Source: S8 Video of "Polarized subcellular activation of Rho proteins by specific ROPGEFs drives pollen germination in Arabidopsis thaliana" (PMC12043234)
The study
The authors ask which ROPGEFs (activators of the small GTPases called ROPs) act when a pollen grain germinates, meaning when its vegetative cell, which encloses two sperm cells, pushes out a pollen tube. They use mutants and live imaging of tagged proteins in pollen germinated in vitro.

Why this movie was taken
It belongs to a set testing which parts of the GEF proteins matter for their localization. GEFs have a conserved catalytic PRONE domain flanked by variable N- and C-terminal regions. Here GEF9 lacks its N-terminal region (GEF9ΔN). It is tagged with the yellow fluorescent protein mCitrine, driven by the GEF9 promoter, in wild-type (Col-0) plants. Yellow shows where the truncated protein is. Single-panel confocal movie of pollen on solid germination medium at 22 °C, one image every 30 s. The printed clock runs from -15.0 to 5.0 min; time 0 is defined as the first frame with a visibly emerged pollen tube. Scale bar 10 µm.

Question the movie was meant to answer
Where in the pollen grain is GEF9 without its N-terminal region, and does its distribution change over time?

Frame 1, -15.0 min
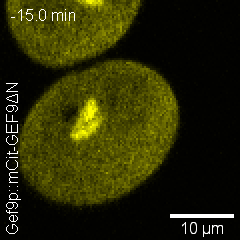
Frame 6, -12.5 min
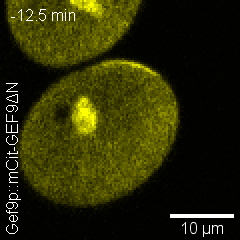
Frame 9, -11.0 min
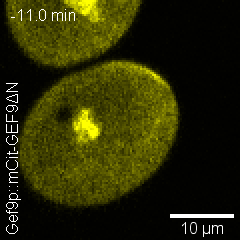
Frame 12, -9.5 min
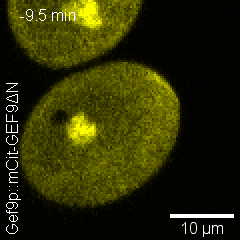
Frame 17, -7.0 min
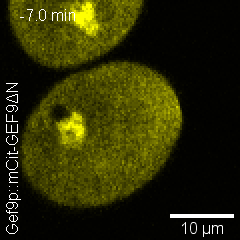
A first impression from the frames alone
GEF9ΔN accumulates strongly in the probable vegetative nucleus. Seen: in both grains a lobed, shape-changing central body is much brighter than the cytoplasm. The background expects a membrane and cytoplasmic regulator and does not mention a nuclear pool. Established: the pollen vegetative nucleus is lobed and deformable, and proteins of this size normally need active import to accumulate. Inference: losing the N-terminus may remove a nuclear-export or cytoplasmic-retention signal, or expose an import signal. Nuclear sequestration could then lower the pool available to the membrane and contribute to the weak cortical domain.

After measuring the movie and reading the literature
Shortened GEF9 pools in a central pollen body
In the two pollen grains visible in one movie, a shortened form of the protein GEF9 collects two- to three-fold in a central body that the authors mark as around the sperm cells; its solid, lobed shape fits the vegetative nucleus somewhat better, but no marker settles which it is.

No nuclear or sperm-membrane marker accompanies this movie, so the identity of the bright body cannot be proved, and its cause cannot be tested at all.

What is seen is clear. GEF9 lacking its N-terminal region collects in one internal body in 2 of 2 visible grains. In the main grain it is present in 41 of 41 frames, 2.0 to 3.3 times brighter than nearby cytoplasm; the neighbour's is similar. Clipped pixels make these ratios lower bounds. Near frame 23 it shrinks and dims while the cytoplasm is steady and the neighbour bright, most simply because it moves out of the optical section.

The authors already mark this body in Fig 3C, and a fainter one with full-length GEF9 in Fig 1A, as localization around the sperm cells. I tested geometry in the one grain that could be tested. A membrane coat around two sperm cells should look like two rings; this body is brightest at its core, and no frame of 41 has a dip like that of a simulated double shell. It is lobed and changes outline, as the Arabidopsis vegetative nucleus is lobed, whereas the membrane round the sperm is eyeglass-shaped. I favour the nucleus at about 55%. Against it stand the Fig 1H ring formed by full-length GEF8 and GEF9, gaps visible by eye in frames 2 and 17, saturation that may hide dips, and an idealised simulation. Cytoplasm enclosed around the germ unit was not simulated and remains possible.

Loss of the N-terminus as the cause is weaker. The single full-length GEF9 movie has a faint body, 1.66x by a measure giving 3.37x here, in line with a raised pool. But GEF8ΔN also gives only 1.66x, so 1 of 2 truncations shows a strong body; another window measure does not separate the faint bodies from movies without one; Fig 1H shows a bright body with full-length proteins; and laser power differed between lines. An exposed import signal, a lost export signal, cleaved mCitrine and any drain on the cortical patch are all untested.

Nearest in print is the source paper itself. A rice relative, RopGEF8, gave nuclear signal in tobacco leaf, so a nuclear ROPGEF has precedent. What is new is a measured enrichment and an argument against a thin shell in one grain. A nuclear and a sperm-membrane marker in z-stacks of matched lines, with a blot, would decide it.

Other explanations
Identity rivals:
1. Protein around the sperm cells (membrane or enclosed vegetative cytoplasm), the authors' reading: 33%. For: captions and the Fig 1H ring; ROP proteins are known at that membrane. Against: filled, no two-ring shape in 41 of 41 frames of 1 grain. This speaks against a thin membrane coat, much less against enclosed cytoplasm or a tangential cut. The adjacent dark sphere has no bright ring; whether it is a sperm cell or a vacuole is not known.
2. Aggregate or organelle cluster: 10%. For: no marker. Against: smooth shape change; weaker bodies with full-length GEF9 and GEF8ΔN.
3. Display, bleaching or focus artefact for the body itself: under 3%. 2 of 2 grains, steady cytoplasm.
Cause rivals (a separate question):
4. Focal-plane, grain-to-grain or line difference rather than truncation: about 50%. Fig 1H shows a bright body with full-length proteins.
5. Cleaved mCitrine: about 15%, untested. Passive entry alone would not readily give 2-3x over cytoplasm (inference).

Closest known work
Nearest, PMC12043234 (opened): same grain, body already marked, as around the sperm cells, for GEF9ΔN and full-length GEF9. Left as new: only the measured enrichment and the case against a thin shell in one grain; the nuclear identity is a proposal.
PMC7057574 (opened): rice RopGEF8-GFP associated with the nucleus when overexpressed in tobacco leaf; same family, but full length, 35S, leaf cells. It also summarises earlier work placing Arabidopsis RopGEF8/9 at the pollen-tube apical membrane.
PMC9909283 (opened): membrane round the sperm cells is eyeglass-shaped, ROPs among its few known residents; supports the rival, no GEFs.
PMC11828830 (opened): lobed vegetative nucleus beside sperm cells in hydrated Arabidopsis pollen; no GEFs.
PMC3871813 (seen in search only): PRK2 and RopGEF12 membrane recruitment.

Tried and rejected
A generic brightest-window measure was rejected: segmentation failed on GEF12, merged neighbours and picked up tube tips. A central-window maximum/median gives 3.08 for GEF9ΔN, but 1.52 for full-length GEF9 and 1.59 for GEF8ΔN against 1.24-1.63 in movies without a visible body. It therefore fails to detect the faint bodies; that of GEF9 rests on the images and the paper's asterisks, that of GEF8ΔN on the images only. The µm values of a check were discarded. 'Equally bright in all frames' is rejected (dip near frame 23). Not run: the shell test on the neighbour (cut off and overprinted), a simulation of enclosed cytoplasm, and the shell test on a real ring (Fig 1H was judged by eye). Weakening of the cortical patch by sequestration could not be tested.

